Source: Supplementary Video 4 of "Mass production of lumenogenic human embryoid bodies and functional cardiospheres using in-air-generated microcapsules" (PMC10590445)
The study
The authors enclose human pluripotent stem cells in hollow, thin-shelled alginate microcapsules made by colliding three liquid jets in air. They culture the cells inside as small aggregates, expose them to mesoderm and then cardiac differentiation medium, and examine the resulting spheroids, called cardiospheres.

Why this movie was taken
To look at a live cardiosphere inside a microcapsule without electrical stimulation. The cells are human embryonic stem cells (HES3) carrying two reporters: NKX2-5 eGFP (green, reports activity of a cardiac gene) and alpha-actinin fused to mRubyII (red, labels sarcomere Z-lines; the supplement calls the red protein mCherry). The file opens with a title card and contains brightfield, green and red recordings; they appear to be shown one after another, ending with the red channel labelled α-Actinin. Scale bar in the red section 50 µm. The age of this culture, frame interval and playback speed are not stated.

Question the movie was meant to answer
Without electrical stimulation, what do the cardiosphere and its alpha-actinin-labelled structures do over time, if anything?

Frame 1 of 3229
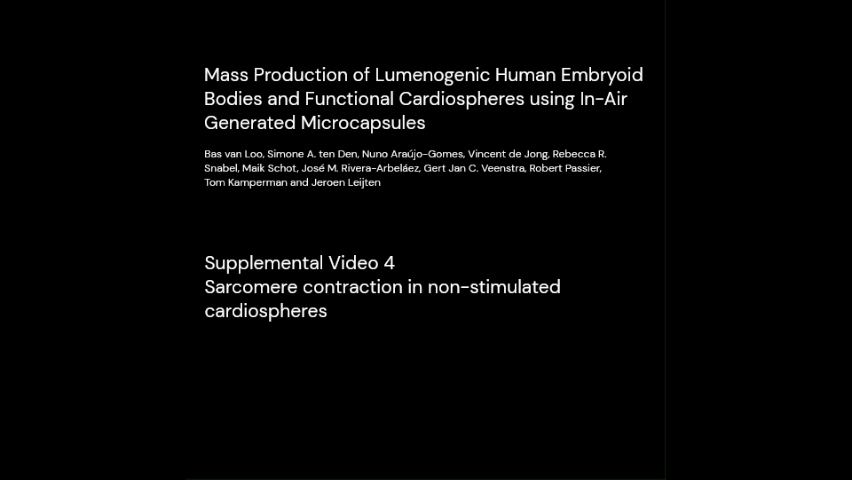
A cardiosphere is a ball of cardiomyocytes and possibly other mesoderm-derived cells, here differentiated from HES3 human embryonic stem cells inside a hollow alginate shell. Alginate offers cells few adhesion sites, so they bind mainly to one another, and contraction should deform the spheroid itself. The NKX2-5 eGFP reporter marks cells that have activated this cardiac transcription factor gene; alpha-actinin–mRubyII marks Z-lines, where actin filaments of neighbouring sarcomeres are anchored.

In cardiomyocytes generally, an action potential opens L-type calcium channels, calcium entry triggers further release from the sarcoplasmic reticulum, and calcium binding to troponin lets myosin pull on actin, drawing Z-lines together. Calcium removal then allows relaxation. Stem-cell-derived cardiomyocytes are usually immature, with little of the inward-rectifier current that stabilises resting potential, so they often fire unprompted, and gap junctions can spread each beat between cells.

Without electrical pacing, any rhythmic beating here would have to arise within the tissue. The movie tests whether that happens, and whether labelled sarcomeres move with it. No cells are visible yet: the opening frame is a title card announcing sarcomere contraction, which is the authors' conclusion, so the cardiosphere's present state remains unknown.

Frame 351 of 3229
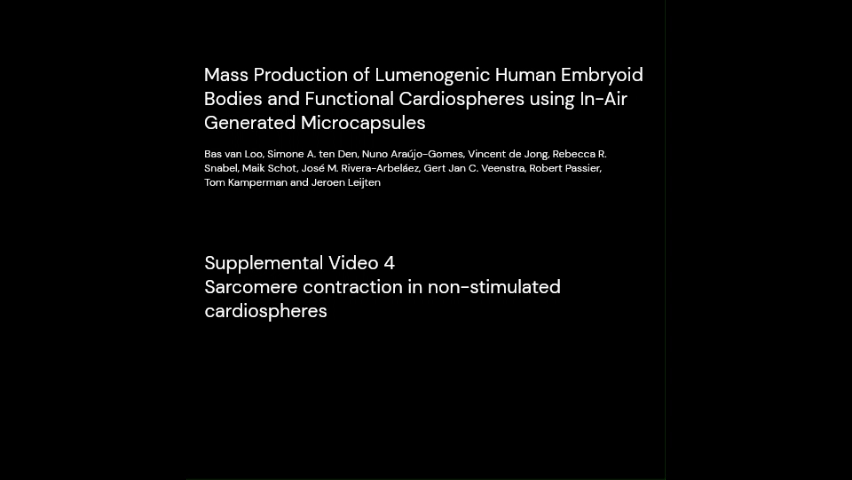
The cardiosphere has still not appeared: the title card fills this whole interval, so these frames say nothing about whether the tissue beats, rests or drifts, and the unchanged picture must not be read as a quiescent spheroid.

When the tissue does come into view, spontaneous contraction should show itself as a repeated, quick inward pull of cells toward one another followed by a return to the same positions, because relaxing cardiomyocytes are re-lengthened by the elastic recoil of their own titin and of their neighbours. Passive drift or rolling inside the hollow capsule would instead carry the whole spheroid along without changing distances between its cells. In the alpha-actinin channel, the stricter test is whether labelled structures move closer together and then apart; displacement alone could mean they are being dragged by contracting neighbours.

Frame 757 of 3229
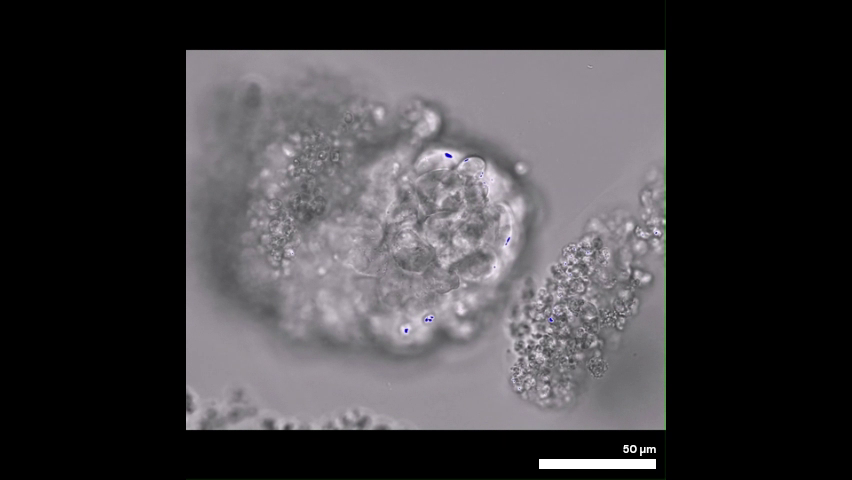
The cardiosphere beats twice without pacing. Through most of the interval, the cells in its compact rounded lobe hold one arrangement. They are drawn together in a first contraction that peaks near frame 433, of which the shift at frame 419 is the onset, and in a second that peaks near frame 619. The lobe's upper edge travels about 3 µm inward each time while its lower cells move about 1 µm to meet it, so distances within the tissue shorten. Most of the recovery takes only some 20 frames, and the resting arrangement is kept to frame 757. The granular clump beside the cardiosphere moves no more than about 0.3 µm, which argues against stage movement or a focus change, and the return to the same positions argues against drift or rolling.

The larger, hazier part of the body shifts only about 0.6 µm. Contractile cells may therefore be concentrated in the lobe, with non-muscle or poorly coupled tissue beside it, although blur could hide small motion there. Several lobe cells show rounder, sharper outlines during each beat, so part of the pull is probably out of plane. Brightfield cannot show which cells generate force and which are dragged. The stationary granular clump is probably dead or dying cells.

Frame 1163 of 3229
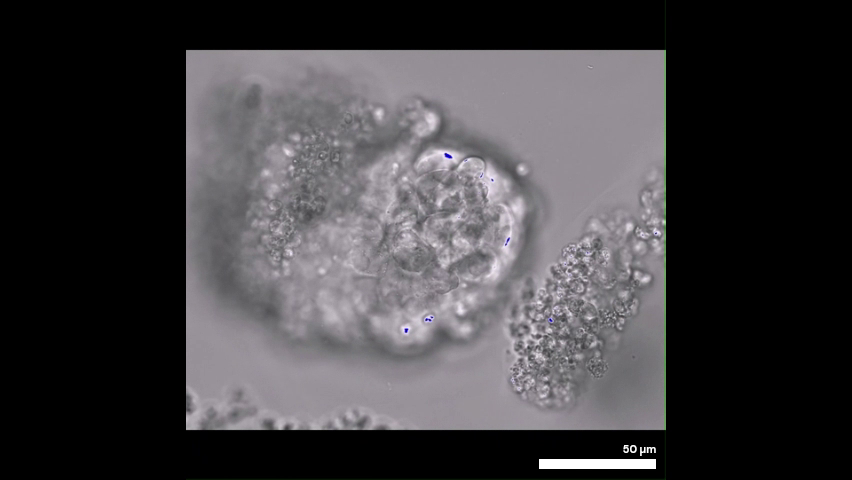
The cardiosphere contracts three more times without pacing, peaking near frames 775, 901 and 1087, and returns to the same relaxed arrangement after each. The lobe's upper edge is drawn inward by about 3 µm, its lower cells rise by about 1 µm, and several interior cells show rounder, sharper outlines. The displacements are almost the same in all three beats and in the two before, while the neighbouring clump stays nearly still. This is sustained beating, not a one-off disturbance.

The gaps between peaks, counted from the previous beat at frame 619, are about 156, 126 and 186 frames, so the strength of the beat is steadier than its timing. Human embryonic stem cell-derived cardiomyocyte clusters elsewhere also vary in their beat-to-beat intervals (PMC8178324). Here the pacemaking cells probably reach threshold after variable delays and then trigger a stereotyped response.

Many cells are displaced at once, so the lobe acts as a mechanically linked unit. Gap-junction spread of excitation would probably explain this, although a few contracting cells could drag passive neighbours. The rounder outlines may reflect cells shortening and thickening, or cells pulled into the focal plane. Each contraction takes roughly 30 frames and is followed by a much longer rest.

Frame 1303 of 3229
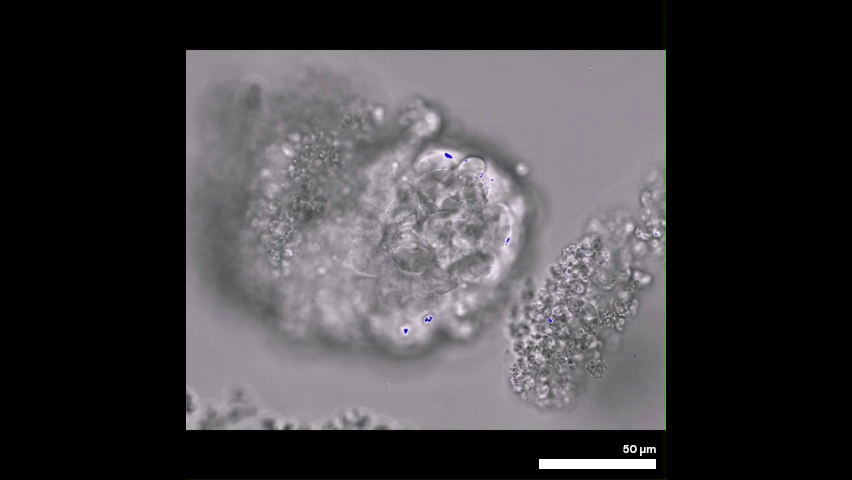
The cardiosphere stays in its relaxed state throughout this interval. The lobe's cells keep the same outlines and spacing from frame 1163 to 1303, and no contraction occurs. With the last beat peaking near frame 1087, the rest has now lasted more than 200 frames, longer than any earlier gap between beats, which reached about 186. This supports brief contractions separated by longer, uneven rests, though without a stated frame interval it gives no rate in seconds.

The unchanged cell positions also show that the tissue does not creep or roll between beats, so elastic recoil appears to have returned it to a stable resting shape. During such a pause, cardiomyocytes generally keep cytosolic calcium low, through SERCA uptake and sodium–calcium exchange, while spontaneously active cells drift slowly toward threshold. These cells are probably doing the same, but brightfield cannot show voltage or calcium, and stillness alone does not prove another beat is coming.

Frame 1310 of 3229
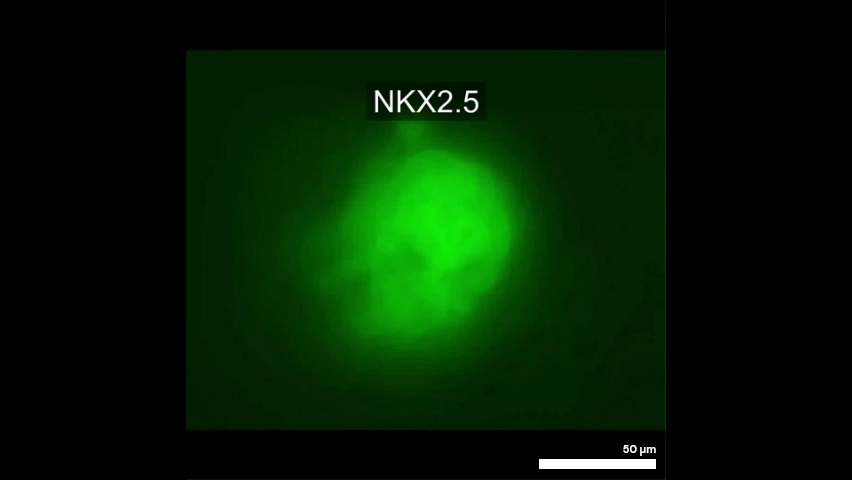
The lobe that contracted in brightfield is also where the cardiac programme is most active. The recording has switched to the NKX2-5 eGFP reporter, so the sudden difference is a change of channel, not of the tissue. Reporter signal is strongest across the beating lobe, continues more weakly into the tissue below it, and fades through most of the larger hazy body. This supports the earlier suggestion that cardiac cells are concentrated in the lobe, although out-of-focus light and tissue thickness also affect brightness.

The granular clump shows no obvious signal, consistent with dead or non-cardiac cells. Within the lobe, a dimmer patch lies about where a large rounded cell sat in brightfield, so that cell may express less reporter.

In heart development, NKX2-5 works with GATA4 and TBX5 to activate sarcomere genes, but progenitors express it too, so eGFP marks cardiac identity rather than contractile ability. These few frames show no clear beat.

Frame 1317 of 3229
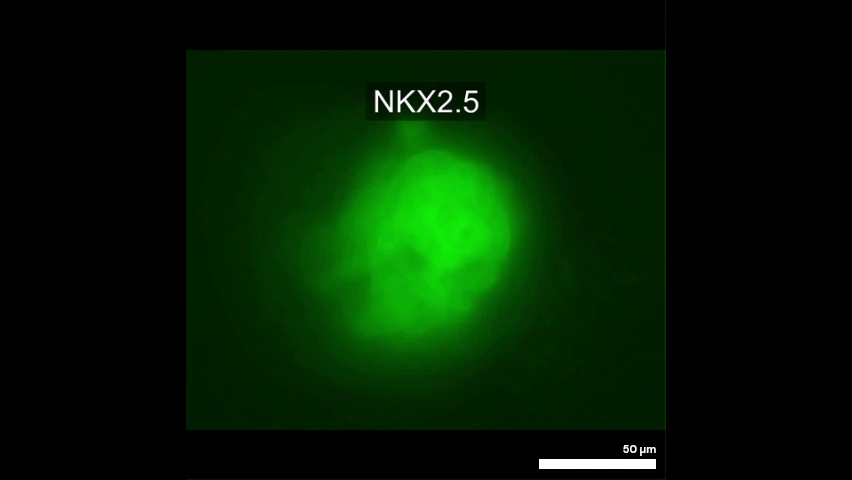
The NKX2-5-positive lobe stays at rest over these seven frames: its outer edge, the dimmer patch in its interior and the weaker tissue below all keep their positions, so no contraction was caught. The slightly crisper edges probably come from the video settling after the channel switch, and should not be read as cells tightening or as a rise in reporter.

The persistent dim patch supports a real local difference in expression or tissue thickness over a momentary artefact. eGFP generally matures over tens of minutes or longer and lasts for many hours, so its level reflects accumulated NKX2-5 promoter activity and would not be expected to rise and fall with each beat. If the lobe contracts later in this channel, the sign should be labelled cells shifting together and returning, and any brief brightening would more likely come from tissue thickening or moving through focus. An interval this short fits easily within the longer rests seen in brightfield.

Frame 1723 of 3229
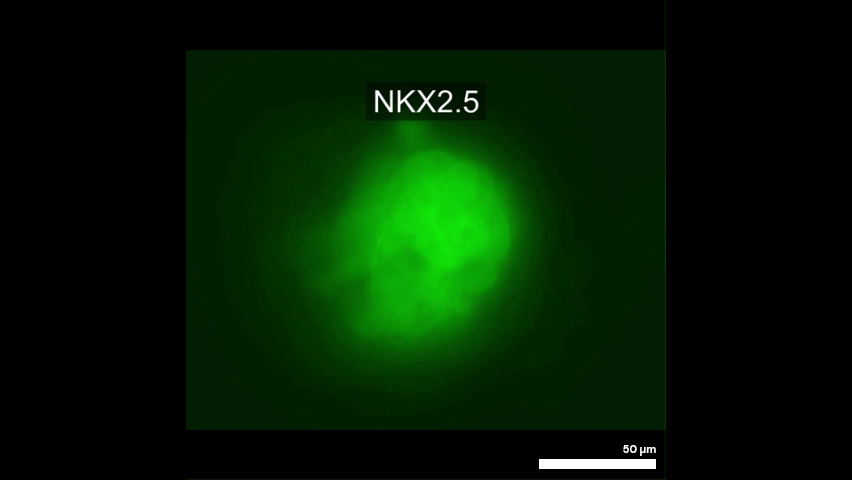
The NKX2-5-positive lobe contracts twice without pacing, with peaks near frames 1507 and 1627, so the cells with the strongest cardiac reporter signal are in the tissue that moves. At each beat the lobe's upper edge is drawn inward by about 3 µm, its lower margin rises by about 1 µm, and the dim interior patch becomes less distinct. The faintly labelled projection above the lobe follows it inward by nearly 3 µm, so it is probably attached and pulled along. Most of the movement is over within about 20 frames, and the lobe rests in its original shape before, between and after the two beats.

A rest of nearly 190 frames precedes the first of these beats, and only about 120 frames separate their peaks. Such uneven spacing continues what brightfield showed, and gives no sign that excitation light has stopped the beat.

The stable reporter pattern between beats fits accumulated eGFP in cells that keep their places. Because eGFP generally spreads through cytoplasm and nucleus, it outlines no sarcomeres, and out-of-focus light softens cell borders. The alpha-actinin label should be a better test of the contractile lattice itself.

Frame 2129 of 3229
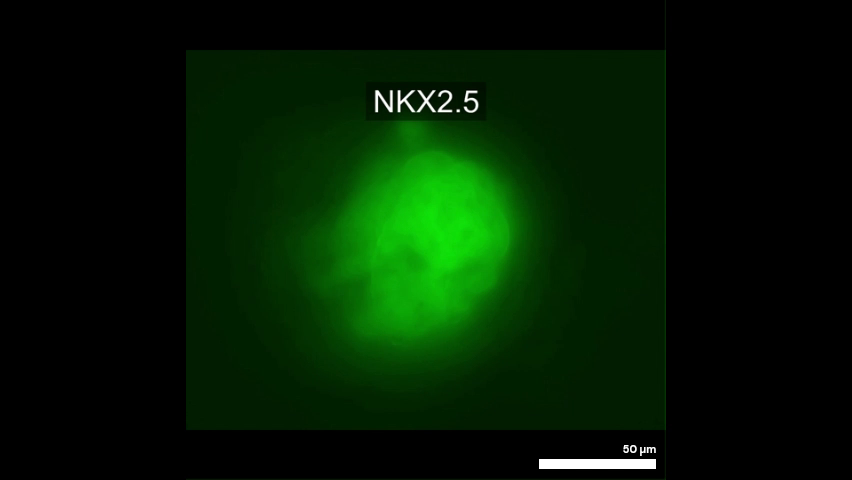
The NKX2-5-positive lobe again contracts and relaxes twice without pacing, peaking near frames 1795 and 1993. Its upper edge is pulled inward by about 3 µm and the dim interior patch blurs and shifts. The lower margin moves about 1 µm the other way, so the two ends approach each other: the tissue is shortening by several per cent of its length, not sliding as a whole. Each contraction is largely over within about 20 frames, and the lobe is at rest at 2129.

The small projection above the lobe moves toward it on both occasions, as in the two earlier beats. The near-identical shape of all these contractions suggests that the same mechanical path is used each time, with titin and neighbouring tissue probably storing the recoil that restores the lobe.

The rests are unequal, since peaks are about 168 and then 198 frames apart. Timing therefore varies while amplitude does not, as would be expected if the pacemaking cells reach threshold after variable delays. The reporter pattern deforms with the tissue, but eGFP cannot show whether every labelled cell generates force.

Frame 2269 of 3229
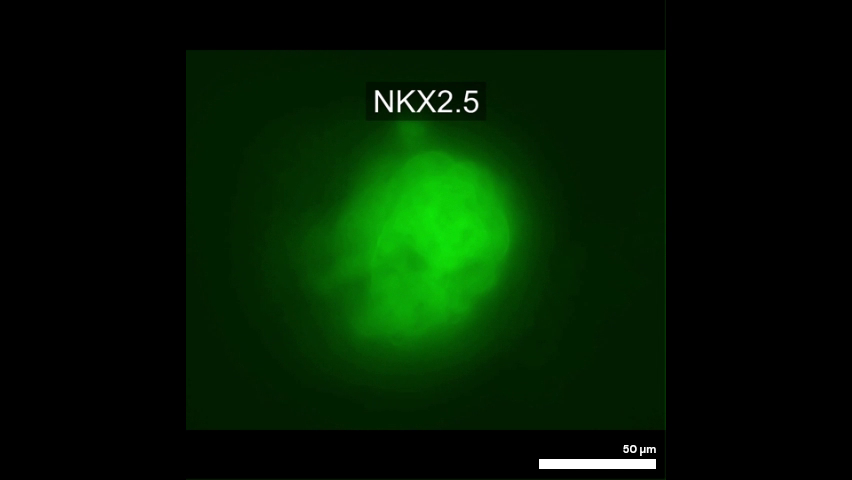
The cardiosphere beats once more without pacing and then rests. Near frame 2155 the upper edge of the NKX2-5-positive lobe is drawn inward by about 3 µm, the projection above it follows, and the dim interior patch is displaced and less distinct. By frame 2167 both the margin and the interior are almost back, on nearly the same time course, so the lobe relaxes as one unit. A small residual deformation fades over the next frames, and from 2199 to 2269 the whole pattern holds its resting form.

The visible deformation is largely confined to about 20 frames and is followed by a rest of about 100 frames that lasts to the end of this recording. In cardiomyocytes generally, relaxation proceeds as SERCA and sodium–calcium exchange clear calcium and cross-bridges detach, and the same is probably happening here. The small late residue may be slow elastic recoil or return to focus. Beats are thus separated by real diastolic pauses. This one came about 162 frames after the last, within the range of 120 to 198 seen in this channel, but the rate in seconds remains unknown.

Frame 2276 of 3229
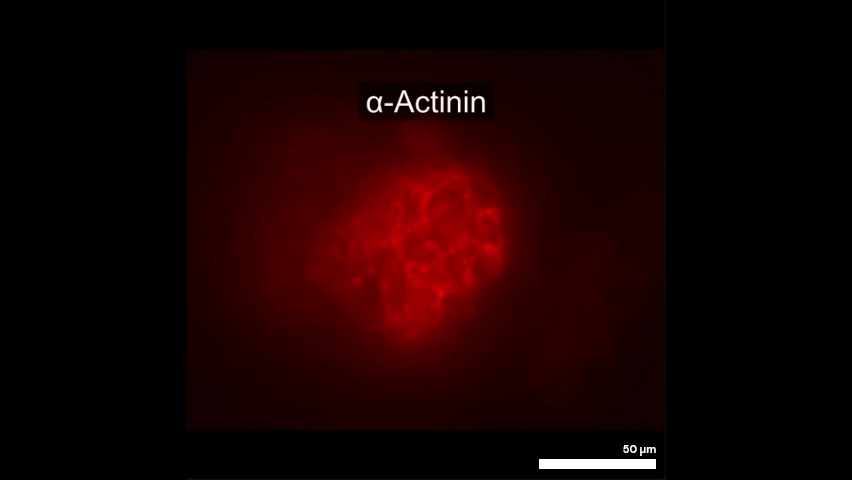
The cardiomyocytes of the beating lobe have built a contractile apparatus: with the recording now switched to alpha-actinin–mRubyII, signal is concentrated in the NKX2-5-positive lobe and the tissue below it. The reporters' overlap strengthens the case that this region generates the force, rather than merely being dragged.

Alpha-actinin forms bright rims and spots around darker rounded areas roughly 10–20 µm across. In immature cardiomyocytes, myofibrils often run near the cell edge and anchor at cell–cell junctions, so the rims are probably peripheral sarcomeres in adjoining cells. The dark areas may be nuclei, myofibril-poor cytoplasm or unlabelled cells; one lies near the dim NKX2-5 patch. Regular Z-line striations are not resolved, perhaps because of thickness and blur, so sarcomere length cannot be measured.

The network holds still over these few frames, so no contraction is shown yet. A faint haze beside the cardiosphere, probably the granular clump, may be autofluorescence.

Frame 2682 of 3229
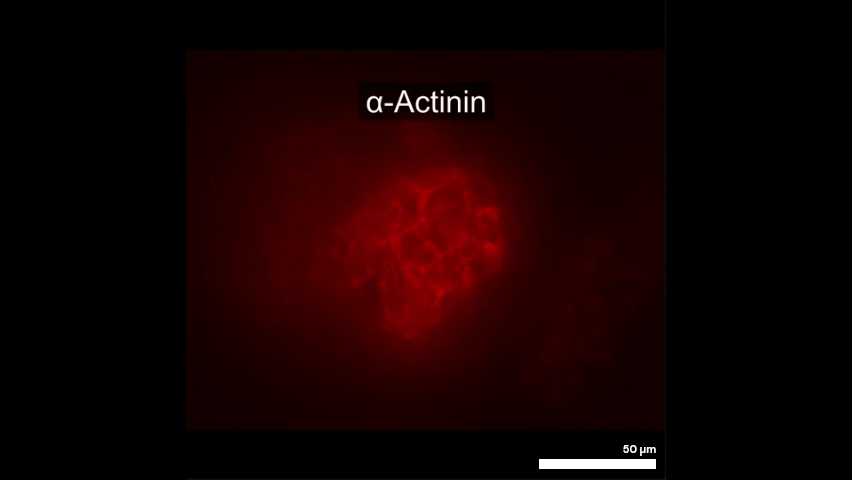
The alpha-actinin network now contracts and relaxes repeatedly without pacing, passing the stricter test set earlier. Five beats peak near frames 2287, 2377, 2467, 2557 and 2623. In each, the upper rims and the large rounded area they enclose move about 3 µm toward the lower tissue, whose bright spots rise by about 1–1.5 µm to meet them. The distance between labelled structures therefore shortens from both ends and then recovers. This is probably the summed shortening of many unresolved sarcomeres, as myosin draws actin inward from opposing Z-lines. Individual Z-line spacing is still not visible, so some rims could be passively pulled.

Peaks are only 66 to 90 frames apart, about half the spacing in the NKX2-5 recording, yet each contraction takes about the same 20 frames. The rests have shortened, not the beats. Faster playback would have compressed both, so the pacemaking cells are probably firing faster. Excitation light, warming or time between recordings could be responsible, and the movie cannot separate these.

The strands across the middle of the lobe look more continuous during each beat, perhaps because cells crowd together or move into focus. Alpha-actinin signal falls steadily through contraction and rest. Photobleaching is the likely cause; the preserved network gives no sign of sarcomere disassembly.

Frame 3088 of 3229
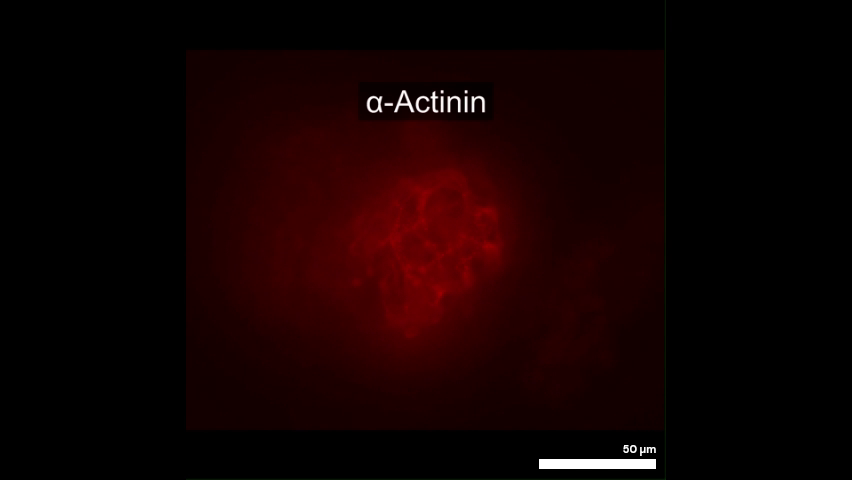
The cardiosphere contracts five more times without pacing, with peaks near frames 2707, 2797, 2893, 2971 and 3049, and its alpha-actinin network returns to the same resting layout after each. At every beat the upper rims are drawn about 3 µm toward the lower tissue, whose bright spots rise by about 1–1.5 µm, and the strand across the middle of the lobe becomes more continuous.

The gaps run from 78 to 96 frames, so the quicker pace of the previous interval is held, with moderate variation. The excursion does not shrink from beat to beat, which gives no sign of fatigue or of incomplete relaxation at this pace.

The repeated appearance of the mid-lobe strand probably marks where cells are pressed together or lifted into focus with each beat. Such faithful recovery suggests that Z-lines and cell junctions keep their attachments under load. In living muscle, Z-line proteins exchange with a soluble pool (PMC4718571), but probably too slowly to rebuild the network within one beat, so the lattice most likely moves as a whole.

Label fading continues with no loss of movement, which still fits photobleaching over sarcomere loss.

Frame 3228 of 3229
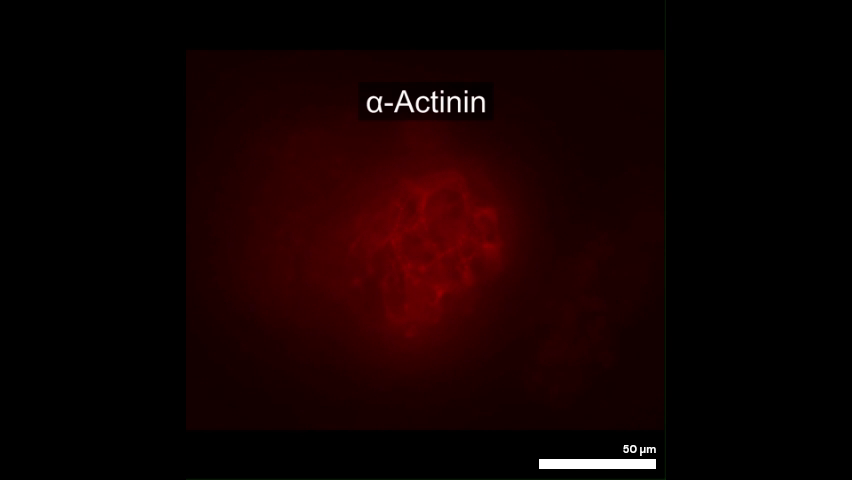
The cardiosphere beats twice more without pacing, and closer sampling shows how quickly its alpha-actinin network shortens and recovers. The network is at rest at frame 3111. By about 3133 the upper rims are drawn some 3 µm toward the lower tissue, which rises about 1–1.5 µm, the large rounded area they enclose narrows, and the mid-lobe strand becomes more continuous. By 3158 the resting layout is back, and it holds until the next contraction, which peaks near 3217. The visible deformation takes about 20 frames. This speed, small beside the rest, fits calcium clearance and cross-bridge detachment, followed by elastic recoil.

At frame 3228 the upper rims sit slightly inward because the tissue is in the late, relaxing part of that last beat, and the recording ends before it is complete. The two peaks are about 84 frames apart, as is the first from the beat before it, so the pace of this recording is kept to its end.

Overall, the tissue contracts repeatedly on its own and its labelled network moves with it. Individual sarcomere shortening, the pacemaking cells and the beat rate in seconds remain unresolved.

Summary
The cardiosphere beats repeatedly without pacing. In cardiomyocytes generally, self-generated action potentials release calcium, myosin pulls Z-lines together, and calcium removal with elastic recoil restores length; that cycle probably runs here, though neither voltage nor calcium was imaged in it. In the study's companion calcium movie, several unstimulated spheroids flash at separate times, which supports self-generated calcium cycling. Here, after the title card, brightfield shows five contractions of the compact lobe (peaks near frames 433, 619, 775, 901 and 1087) while the neighbouring granular clump stays nearly still. The NKX2-5 reporter is strongest in this same lobe, which contracts five more times (1507, 1627, 1795, 1993, 2155). The alpha-actinin–mRubyII network of rims and spots contracts twelve times between 2287 and 3217. In each beat the upper part moves about 3 µm inward and the lower tissue about 1–1.5 µm toward it, and the resting layout returns. Contractions take about 20–30 frames. The label fades, probably by photobleaching, with no loss of movement.

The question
Largely answered. Without stimulation, the cardiosphere contracts and relaxes repeatedly, and its alpha-actinin structures move closer together and apart with each beat, which rules out simple drift. Beating is not perfectly regular: peaks are 126–186 frames apart in brightfield, 120–198 in the NKX2-5 recording and 66–96 in the alpha-actinin recording. It does not show sarcomere contraction directly: individual Z-lines are unresolved, so some rims may be dragged by neighbours. The rate in seconds cannot be given, because frame interval and playback speed are unstated. The channels were shown sequentially, so individual beats cannot be compared between markers. This movie has no matched control in the same channels.

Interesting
Beats come about twice as often in the alpha-actinin recording as in the NKX2-5 one, with contraction lasting about the same number of frames. The rests shorten, so faster playback alone does not explain it. I am confident of the frame counts but unsure of the cause, which could be excitation light, warming or elapsed time. Time-stamped recordings with channel order and light dose varied would test this.

Beating, NKX2-5 and alpha-actinin are concentrated in one lobe, while the larger hazy body moves only about 0.6 µm. Cardiac fate may be regionally restricted, leaving non-muscle tissue beside it. I am moderately sure, since depth and blur also lower signal. Cleared whole-mount staining for troponin T, fibroblast and endothelial markers would test this.

Alpha-actinin forms rims around dark areas 10–20 µm across, similar in size to the rounded cells that stand out in brightfield during a beat. These could be immature cells with peripheral myofibrils, or small cavities lined by muscle. I am confident of the pattern but unsure of its meaning. Membrane, nuclear and N-cadherin labels at high resolution would separate these.

Both ends of the lobe converge, but the upper end travels two to three times as far, in nearly the same way each beat. A stiffer anchorage below, aligned myofibrils or a fixed activation path could explain this. I am confident of the asymmetry, less of its cause. Fast calcium imaging with strain mapping would locate initiation, and local laser cuts would test anchorage.

